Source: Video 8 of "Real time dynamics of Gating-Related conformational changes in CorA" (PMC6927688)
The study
CorA is a bacterial Mg2+ channel made of five subunits, and Mg2+ bound between its intracellular domains closes it. The authors image single channels in membranes while changing the Mg2+ concentration, to study how gating relates to channel structure.

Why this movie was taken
It is the low-Mg2+ member of a set recorded at different Mg2+ concentrations; a companion movie shows saturating Mg2+. Purified wild-type Thermotoga maritima CorA, reconstituted in densely packed lipid membranes on mica, is imaged in liquid just after complete Mg2+ depletion (label: 0 mM Mg2+). The intracellular face should be the one seen, judging from the text; the caption does not say. There is no fluorescent marker: colour is surface height, dark low and bright high, full range 5 nm. Single panel; stated full frame 100 nm, printed scale bar 10 nm. Scan rate 1.8 frames per second (about 0.55 s per frame); the clock runs from 0 to 59.95 s. The file repeats frames (about 110 distinct). The paper does not identify the large white areas at the edges.

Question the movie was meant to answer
What shapes and heights do individual CorA molecules show just after Mg2+ removal, and do these change over time?

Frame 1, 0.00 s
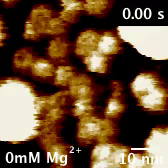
Each rounded protrusion, roughly 10 nm wide, is probably one CorA channel or part of one, with the intracellular face likely pointing up at the tip. From crystal and cryo-EM structures, five identical subunits line a central pore, and their large cytoplasmic domains form a funnel above the membrane. In the usual model, Mg2+ bridging neighbouring domains holds this funnel in a compact, fivefold, closed state. When cytoplasmic Mg2+ falls, the bridges empty and the subunits shift apart, letting Mg2+ enter the cell until it rebinds and shuts the channel: a negative feedback. A rival view from neutron scattering is that symmetric and asymmetric forms interchange with or without Mg2+, and removal mainly favours conducting ones (PMC8865849). Here Mg2+ has just been removed, so the movie asks which shapes the unbridged pentamers adopt and whether they switch between them.

Already the population is not uniform. Some channels are low and broad, one at the left with a shallow central dip; others raise a single tall peak, central or off to one side, and a few neighbours stand several nanometres above the dark gaps. That fits cytoplasmic domains no longer held in one symmetric arrangement, though crowding, tilt or incomplete pentamers could also contribute. One frame cannot separate fixed differences from moving ones; ragged edges hint at movement during scanning, but tip effects could also produce them. The large height-saturated areas remain unidentified.

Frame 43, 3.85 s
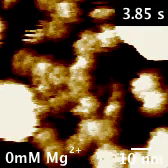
The CorA channels are moving sideways in the membrane, and the tall ones mostly stay tall while they move. A low, rounded channel beside the upper trio drifts more than its own width over about two seconds and joins a cluster of low neighbours. The trio's lower tall member slides away to the side and becomes narrow and slanted, while the other two stay paired. Near the upper left, a broad low patch breaks into streaks, which supports the earlier hint of movement faster than one scan.

Diffusion this slow is far below that of a free membrane protein, so crowding and contact with mica probably hold the channels back; tip pushing could add to the movement. Height also fluctuates: in the isolated tall pair on the right, one half dips for about a second, then recovers. That could be a loosened cytoplasmic domain rearranging, but tilt or vertical motion would look similar. The dip in the left channel comes and goes, so it is no evidence of gating.

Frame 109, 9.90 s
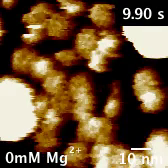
One CorA in the isolated pair on the right flickers in height before settling lower. Its upper member starts tall, loses height by 6.60 s, is tall again at 7.15 and 8.25 s, and from 8.80 to 9.90 s shows a broad, lower top while its partner mostly stays tall. The quick returns are followed by at least three low scans in a row, and the channel hardly moves. That fits a channel whose unbridged cytoplasmic domains switch arrangement within about a second, perhaps with one raised domain settling among the others. Tilting or sinking in the membrane remains possible, and height alone does not say whether the pore is open.

Elsewhere, tall and low channels keep their character as they move. The tall channel that had left the trio wanders back and forth, then rejoins its tall neighbour, while the trio's low member stays low. The back-and-forth path suggests loosely confined diffusion. A low channel beside the wanderer shows a central dip around 5.5–6.6 s, perhaps a ring of subunits, but then blurs, so its symmetry cannot be judged.

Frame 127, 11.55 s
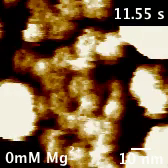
Several low CorA channels now show the ring expected of pentamers: a raised rim around a central dip, probably the cytoplasmic domains around the pore entrance. The trio's low member shows it at 11.00 and 11.55 s, as do low channels in the central cluster, so ring-like and tall forms coexist without Mg2+. The subunits cannot be counted reliably, and a visible dip does not mean an open pore.

The tall pair of the trio separates within about a second: one moves toward the large unidentified area, the other toward a rounded low neighbour, reaching it while still tall. Contact between these channels thus seems short-lived.

In the isolated pair on the right, the lowered channel shows a dipped top at 10.45 s, gains bright patches by 11.00 s, and is as tall as its partner by 11.55 s, ending a low spell of about two seconds. Many channels brighten together at 11.55 s, though those at the left do not, so uneven image levelling may exaggerate this final rise.

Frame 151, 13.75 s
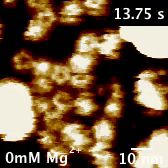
CorA channels now separate clearly into rings and solid tall peaks within single scans, so without Mg2+ the pentamers do not share one conformation. At 13.20 and 13.75 s, low rings about 10 nm wide with a dark central dip stand out at the left and in the central cluster, beside compact tall neighbours. Detail sharpens across the whole field at once, which suggests better tip contact rather than synchronized gating. The left channel's earlier intermittent dip was therefore probably uneven resolution of a persistent ring.

Individual channels remain restless. A central ring, closed at 13.20 s, becomes an open crescent with one raised side by 13.75 s. Loosened cytoplasmic domains could break its symmetry, but movement during the scan could too. Another ring shifts about 4 nm toward a tall neighbour and looks flattened, probably because it moved while scanned. The tall channel at the upper left breaks into low streaks for about a second, then recovers, so its height loss is reversible. None of this shows whether a pore is open.

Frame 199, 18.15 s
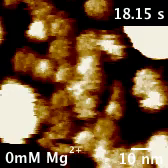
CorA again switches height in place without Mg2+. In the isolated pair on the right, the upper member, which had regained its height, is lower and broader by 18.15 s while its partner stays tall. Another drop in the same channel supports reversible rearrangement of loosened cytoplasmic domains, though tilt remains possible. Near the lower central cluster, a tall channel becomes a clear ring at 14.85 s with little displacement, and a low, broad channel occupies that site from 16.50 s. Ring and tall forms may therefore interconvert, although crowding around 15.95 s makes its identity less certain afterwards.

The packing also loosens and reforms: the central cluster splits around a gap at 16.50–17.05 s, which channels partly refill by 18.15 s. Low channels also fill the gap below the upper-left tall channel, consistent with lateral diffusion.

Central dips fade across the field from 15.40 s, in step with all other fine detail, so poorer tip resolution is the likely cause and this is no evidence of pore closure.

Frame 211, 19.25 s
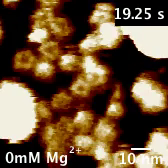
CorA keeps switching height reversibly without Mg2+. In the isolated pair on the right, the upper member is still low at 18.70 s but matches its tall partner by 19.25 s, completing a second low-to-tall return at the same site. Flexible, unbridged cytoplasmic domains could do this, but tilt could too, and several neighbours brighten in the same scan, as at 11.55 s, so levelling or tip contact may exaggerate the rise. The upper-left tall channel's peak vanishes for one scan at 18.70 s, then returns nearby, too brief to tell rearrangement from displacement.

Rings sharpen again at 19.25 s, at the left and in the central cluster, which supports fading dips as a resolution effect rather than pore closure. Beside the central ring, a tall peak joins a low curved rim. This could be one asymmetric pentamer with raised subunits, or two channels in contact.

Packing also shifts: the upper-right tall channel now touches the large unidentified area, and a tall channel appears in the gap left of the central cluster, probably by diffusion.

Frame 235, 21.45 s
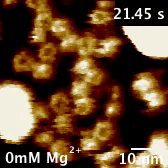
CorA channels without Mg2+ now change between raised and ring-like tops individually, which supports rearrangement of the unbridged cytoplasmic domains. The channel at the lower right hardly moves, yet it goes from a solid top to a clear ring at 20.35 s, loses the dip at 20.90 s and regains it by 21.45 s. Conversely, the central ring develops one raised side at 20.35 s, then a compact top without a dip, while rings elsewhere stay sharp at 21.45 s, so poor resolution alone is unlikely. Tilt, or motion during the scan, could still contribute, and neither form reveals pore state.

The tall channel left of the central cluster is replaced within one scan by a ring only a few nanometres away, probably the same pentamer. The peak-and-rim structure separates into a tall channel and a ring, favouring two touching channels. In the isolated pair both members end tall. The whole field dims after 19.25 s, confirming that levelling or tip contact exaggerated heights then.

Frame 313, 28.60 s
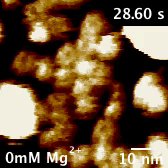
CorA without Mg2+ keeps moving between tall and ring-like tops, and the isolated pair on the right completes its longest cycle so far. The upper member is low from 23.65 to 27.50 s, shows a clear ring at 25.85 s, and by 28.60 s stands at the top of the height range again. A ring in a channel that was tall before and after supports its cytoplasmic domains rearranging, rather than simple tilt. Its partner falls less, is lowest at 24.75–25.85 s and is tall again by 26.95 s. This partly shared fall could be coupling between touching pentamers or image levelling, since much of the field is dim until about 26.4 s.

Not every channel switches this fast: the lower-right channel stays a ring through 27.50 s, its dip only fainter at 28.60 s. The left channel also stays low while the upper-left tall channel rises steeply from 26.95 s, so uniform levelling cannot explain all the late height gains.

A ring between the left channel and the upper-right pair hops about 7 nm toward the central cluster at 26.40 s and lies against a second ring, tightening the packing there. Low channels near the lower gap blur and streak, probably through mobility, so their conformations cannot be followed.

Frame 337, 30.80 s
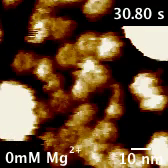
CorA without Mg2+ now shows both lasting contacts and sudden hops. The core of the central cluster, a low channel between two tall ones, holds its arrangement through 30.80 s, while channels around it exchange places. The low channel below the cluster leaves between scans, lies beside the lower-right channel at 29.15–29.70 s, and a similar channel is back near its old place by 30.25 s, probably the same one. The channel above the upper-right tall one breaks away at 29.70 s, jumping about 10 nm, and its former neighbour left behind looks like a ring. Long pauses with sudden hops suggest channels caged by crowding or mica contact, perhaps freed partly by the tip.

In the isolated pair, the upper member opens into a low, uneven crescent at 29.70 s, is patchy and intermediate at 30.25 s, and is tall again by 30.80 s, while the partner stays tall. This brief cycle again favours local rearrangement of cytoplasmic domains. The left ring remains low, so channels differ in how often they switch.

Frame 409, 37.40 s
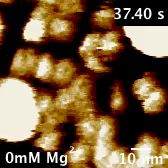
The CorA channels hold one arrangement for several seconds, then the whole field changes within one scan, at 36.85 s. Through 36.30 s the central cluster, a low channel between two tall ones, keeps its shape and place, so some contacts last more than five seconds. At 36.85 s it has dispersed, but far-off and hitherto fixed molecules change in the same scan: the left channel, a low ring until now, becomes a compact tall peak, and the main peak of the narrow structure beside the isolated pair lies about 4 nm away and stays there. One channel escaping a crowded cage would not do this. A sudden disturbance, a change at the tip or an unmarked gap in recording is more likely, although the clock runs on and other immobile landmarks keep their places.

By 37.40 s the left channel is broad and dipped again but still raised, and a curved group surrounds a dip beside the upper-right channels, probably several touching channels rather than one opened pentamer. The isolated pair looks lower as the left side looks higher, so uneven levelling contributes.

Before the break, the pair's upper member shows a dip at 31.90 s and is tall through 36.30 s, repeating its reversible cycle. The low channel left of the cluster stays low through 36.30 s.

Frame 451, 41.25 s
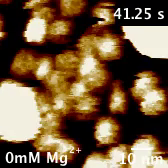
The crowded CorA channels at the centre are now rearranging almost every scan, joining into strings that form and break while single channels hop between them. The curved group is already split by 37.95 s, with a chain of channels trailing from the upper-right pair, which supports my reading of it as several touching channels. The chain stands upright at 39.05 s, slants by 39.60 s as a wide gap opens below it, and is a compact cluster by 41.25 s. The gap partly refills at 40.70 s and clears again. Meanwhile the left channel, the narrow one beside the isolated pair and the pair itself barely move, so mobility differs locally. Weak contacts plus free space probably let the central channels reshuffle, with possible help from the tip.

The left channel stays raised, broad and faintly dipped through 39.05 s, then drops back to its low ring at 39.60 s. The isolated pair does the reverse, lower through 39.05 s and recovered by 39.60 s. Opposite steps on two sides of the field point to levelling for much of both changes, so neither is good evidence of conformational switching. Identities are lost in the chain, so its tall and low forms cannot be assigned either.

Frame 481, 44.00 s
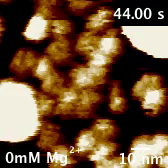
CorA's left channel, low and broad at 42.90 s, rises to a solid tall peak at 43.45 s and is low and dipped again at 44.00 s, without leaving its site. Unsaturated channels at the same level of the scan rise only slightly, so uneven levelling is unlikely to explain it. A brief rearrangement of its unbridged cytoplasmic domains is probable, though tilt or a passing tip interaction cannot be excluded from one scan. After the single compact scan at 36.85 s, this shows the channel can switch and return.

In the isolated pair, the upper member drops by 42.35 s and stays low and broad through 44.00 s beside its tall partner. This is longer than its recent dips, so its dwell times vary.

The bottom channel of the central cluster probably hops to the lower-right one at 41.80 s and back by 42.90 s, echoing its earlier excursion. The chain stays upright until 42.90 s, then slants by 44.00 s, consistent with caged diffusion. Pore state remains unresolved.

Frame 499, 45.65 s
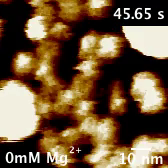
CorA's left channel switches again: it stays low and broad through 45.10 s, then is tall at 45.65 s without leaving its site. A further rise about two seconds after the last makes a chance tip interaction less likely. The channel also narrows from roughly 11 to 8 nm at half height as it rises, which fits loosened cytoplasmic domains regrouping into a compact, raised arrangement, although tilt remains possible.

In the isolated pair, the upper member ends its low spell of about three seconds and matches its tall partner in the same scan. The two sites are far apart, and the narrow channels beside each hardly change, so levelling alone is unlikely; their timing is probably coincidental.

The central chain stands upright until 45.10 s, then breaks up as a low channel moves away and a long gap opens. A tall channel now sits in the space above the lower group, probably by diffusion, though its origin cannot be traced.

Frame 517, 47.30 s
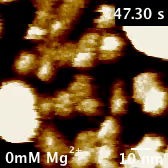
CorA's left channel holds its raised form instead of flickering back. It is still compact and tall at 46.20 and 46.75 s and only slightly lower, faintly dipped, at 47.30 s, so this raised spell lasts at least four scans, about two seconds. Its width stays near 8 nm. A spell this long at a fixed site fits a metastable arrangement of unbridged cytoplasmic domains better than a passing tip contact, though tilt remains possible. The left member of the upper-right pair is low from 46.20 s onward beside a tall partner, so adjacent channels differ in the same scan. In the isolated pair, the upper member dims only a little by 47.30 s beside its full-height partner, too little to call a switch.

The central channels repack: low ones bridge the gap at 46.20 s, then separate into an upper string and a lower cluster divided by a clean gap, probably by caged diffusion. The narrow channel gains a sharply cut bright peak for one scan at 46.75 s, and the upper-left tall channel is cut down to a strip at 47.30 s; both suggest hops or height changes faster than a scan.

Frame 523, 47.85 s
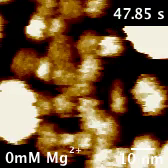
CorA's left channel falls from its raised form to a low, broad top within one scan, without leaving its site. It spreads from about 8 to 11.5 nm at half height and shows little dip, while its narrow neighbour stays tall. That ends a raised spell of about two seconds and fits cytoplasmic domains spreading back out, though tilt remains possible. In the isolated pair, the upper member stays near its tall partner's height, so the two sites do not follow each other.

The channels also close the clean central gap within the scan, so the separation seen at 47.30 s was brief. The channel at the upper string's lower end shifts down toward the gap and looks less tall, and low channels beside and below it link the string to the central cluster. On the cluster's right flank, a raised ridge reaches the tall channel above the lower group. It is probably two or more touching pentamers, because it spans more than one channel, but smearing during a hop could also join them. Identities are again uncertain here. The upper-left tall channel is whole again, so its cut-down strip reflected a transient hop, height change or tip interaction rather than lasting loss.

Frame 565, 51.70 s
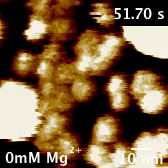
The CorA left channel is in an active spell, changing height without leaving its site. It is compact and tall at 48.40 s, low and broad at 48.95–49.50 s, then compact and tall again from 50.05 through 51.70 s, a raised spell of about two seconds. In the isolated pair, the upper member falls by 48.95 s and stays lower beside its tall partner, so the two sites follow different time courses. That favours local rearrangement of unbridged cytoplasmic domains over levelling, though tilt remains possible. The narrow structure beside the pair gains a cut upper strip at 48.95 s, is elongated and tall by 49.50 s, and stays two-lobed through 51.70 s. Unequal raised domains or two touching molecules could produce this.

The central channels form a chain by 49.50 s, which breaks and leaves a wide gap, probably through caged diffusion. Near the upper-right pair, a curved ridge about 25 nm long surrounds a low channel by 51.70 s. It exceeds one roughly 10-nm pentamer, so it is probably several touching channels. Neither height nor packing reveals pore state.

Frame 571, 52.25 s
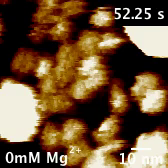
The long curved ridge of CorA comes apart within one scan, which supports several touching channels over one opened pentamer. One tall part now lies lower, against the round low channel of the central cluster, while a low channel and a narrow tall one remain near the upper right. Weak contacts in a loosely caged membrane could allow such a break, perhaps helped by the tip.

The left channel returns to a low, broad top in place, continuing its active spell. The narrow structure loses its upper peak after about two seconds of being two-lobed. Faint low material remains there, so a raised domain may have settled, though a neighbour could have left. In the isolated pair, the upper member stays low beside its tall partner, so levelling alone cannot explain these drops.

The upper-left tall channel is missing from its site, with only low, streaked material and a small peak nearby; displacement and lowering cannot be separated. The tall channel above the lower group is cut off abruptly partway down, consistent with movement or height change faster than one scan.

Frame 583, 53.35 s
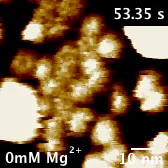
CorA's left channel settles from a featureless low top into a ring with a central dip, seen at 52.80 and again at 53.35 s. Its active spell has therefore returned it to the form it held earlier, as expected if unbridged cytoplasmic domains rearrange reversibly around an intact pentamer. In the isolated pair, the upper member stays low at 52.80 s, then matches its tall partner at 53.35 s, ending a low spell of about four seconds. Several central channels also look higher in that scan, so levelling may exaggerate the rise, but the left ring stays low.

The upper-left tall channel is back by 52.80 s near its old site, so its loss was transient. The channel above the lower group becomes a solid tall peak, by rearrangement or exchange. Below the central cluster, a channel from the lower group shifts upward by 53.35 s and helps close the wide gap, leaving empty space behind; caged diffusion probably continues. Pore state remains unresolved.

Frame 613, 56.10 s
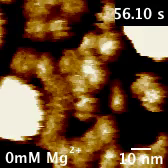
CorA's left channel repeats its reversible cycle: it stays low through 55.00 s, becomes compact and tall at 55.55 s, and is low and broad again by 56.10 s, without leaving its site. Neighbours do not rise in step, so brief regrouping of unbridged cytoplasmic domains is more likely than levelling. In the isolated pair, the upper member drops by 53.90 s and stays low. Its partner looks lower only at 56.10 s, when several other channels also dim, so that last fall is weak evidence.

Between the central cluster and the lower group, a round channel separates at 54.45 s. It probably joins the lower group at 55.00 s, where several tall parts touch, and returns upward by 55.55 s, repeating the earlier caged hopping. Low channels then form an arc around a new gap by 56.10 s, probably separate pentamers in contact.

The upper-left tall channel is low from 55.00 s onward, longer than its earlier losses, though rearrangement and exchange with neighbours cannot be separated.

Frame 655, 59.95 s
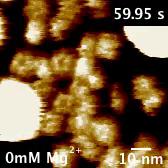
CorA ends the minute as it began, with low rings and solid tall peaks side by side, so without Mg2+ the population never settles into one visible form. The isolated pair now changes in a new way: the partner that stayed tall almost throughout becomes low at 57.75–59.40 s and has partly recovered by 59.95 s. The upper member is low too, apart from a partial rise at 58.85 s. Both members can therefore lower, though a generally dim field may exaggerate it.

The upper-left site regains height unevenly: tall at 58.30 s, low at 58.85 s, and a compact peak at 59.40 s. Its low spell was reversible, though exchange with a neighbour remains possible. The left channel drifts from low to intermediate height, brightens for one scan at 58.85 s, and shows its ring at 59.95 s, when rings also sharpen between it and the central cluster and within that cluster, so improved resolution probably contributes. The narrow structure becomes two-lobed again around 58.30–59.40 s, then low, suggesting a recurring rearrangement or visiting neighbour.

The arc around the gap breaks up as channels shift inward, and by 59.95 s a nearly continuous chain links the upper-right pair to the lower group, probably through caged diffusion. Reversible changes at fixed sites fit flexible, unbridged cytoplasmic domains, but tilt remains possible and height never reveals pore state.

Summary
CorA lets Mg2+ into the cell through a pore lined by five identical subunits. In the usual model, Mg2+ bridging the cytoplasmic domains holds the channel closed and symmetric; without Mg2+ the domains loosen and the channel can open until Mg2+ rebinds. Other work argues that symmetric and asymmetric forms interchange with or without Mg2+, and removal mainly favours conducting ones (PMC8865849). Here low, dipped rings and solid tall peaks coexist from 0 to 59.95 s, and the rings are clearest at 13.20–14.85 and 19.25–26.4 s. Some channels switch without leaving their sites. The upper member of the isolated pair on the right cycles between tall and low, with low spells from one scan to about six seconds. The left channel is low until 36.30 s, then rises repeatedly between 36.85 and 55.55 s. Loosened domains rearranging probably cause this, though tilt is possible. The channels also move sideways, pausing, breaking up and re-forming as strings, probably through caged diffusion with some help from the tip. The largest change, at 36.85 s, alters the whole field in one scan and may be a disturbance, a tip change or a gap in recording.

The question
The movie answers this partly. Individual CorA molecules show at least two forms just after Mg2+ removal: low rings about 11 nm across at half height, and compact peaks about 8 nm wide that often reach the top of the 5 nm range, so their true height is cut off. Crescents and lopsided tops are less certain. Heights do change reversibly, best seen in the left channel (43.45, 45.65–47.30, 48.40, 50.05–51.70 and 55.55 s), where neighbours did not follow, and in the pair's upper member (low at 8.80–10.45, 42.35–45.10 and 48.95–52.80 s beside a taller partner). In the companion movie at saturating Mg2+, most channels are close-packed rings of nearly equal height, with only a few unidentified tall bodies, so the mixture seen here is not the general appearance of CorA in this assay. A companion close-up at low Mg2+ shows one molecule passing between ring and tall-peak forms, which supports switching within single channels. The movie does not show subunit number or pore state. Changes faster than 0.55 s, uneven image levelling, tilt and lost identities limit the rest.

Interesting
1. CorA's left channel changes from quiet to active, but the change begins at 36.85 s, in the same scan as the field-wide break. It may be a long-lived mode set by lipid, mica contact or leftover bound Mg2+, or a consequence of the disturbance. Confidence is high that its behaviour changed, low that the cause lies in the channel. Test: measure dwell times in many channels over longer recordings, with a chelator and varied tip force.

2. The isolated pair stays together for the whole minute, yet its upper member switches far more often than its partner, which becomes clearly low only at 57.75–59.40 s. Contact between neighbours may bias conformation, or one member may be tilted or anchored. The partner is mostly at the height ceiling, which would hide changes. Confidence is moderate for the asymmetry, low for coupling. Test: widen the height range, compare pairs with single channels, and locate subunits with a bound antibody fragment.

3. One core group in the central cluster keeps its arrangement for about 15 s before 36.30 s, whereas later strings there re-form almost every scan. Weak contacts between channels, perhaps through lipid, could cause this; crowding alone might suffice. Confidence is moderate. Test: vary protein density, lipid, support and scan direction, and compare contact lifetimes with simulated crowded discs.

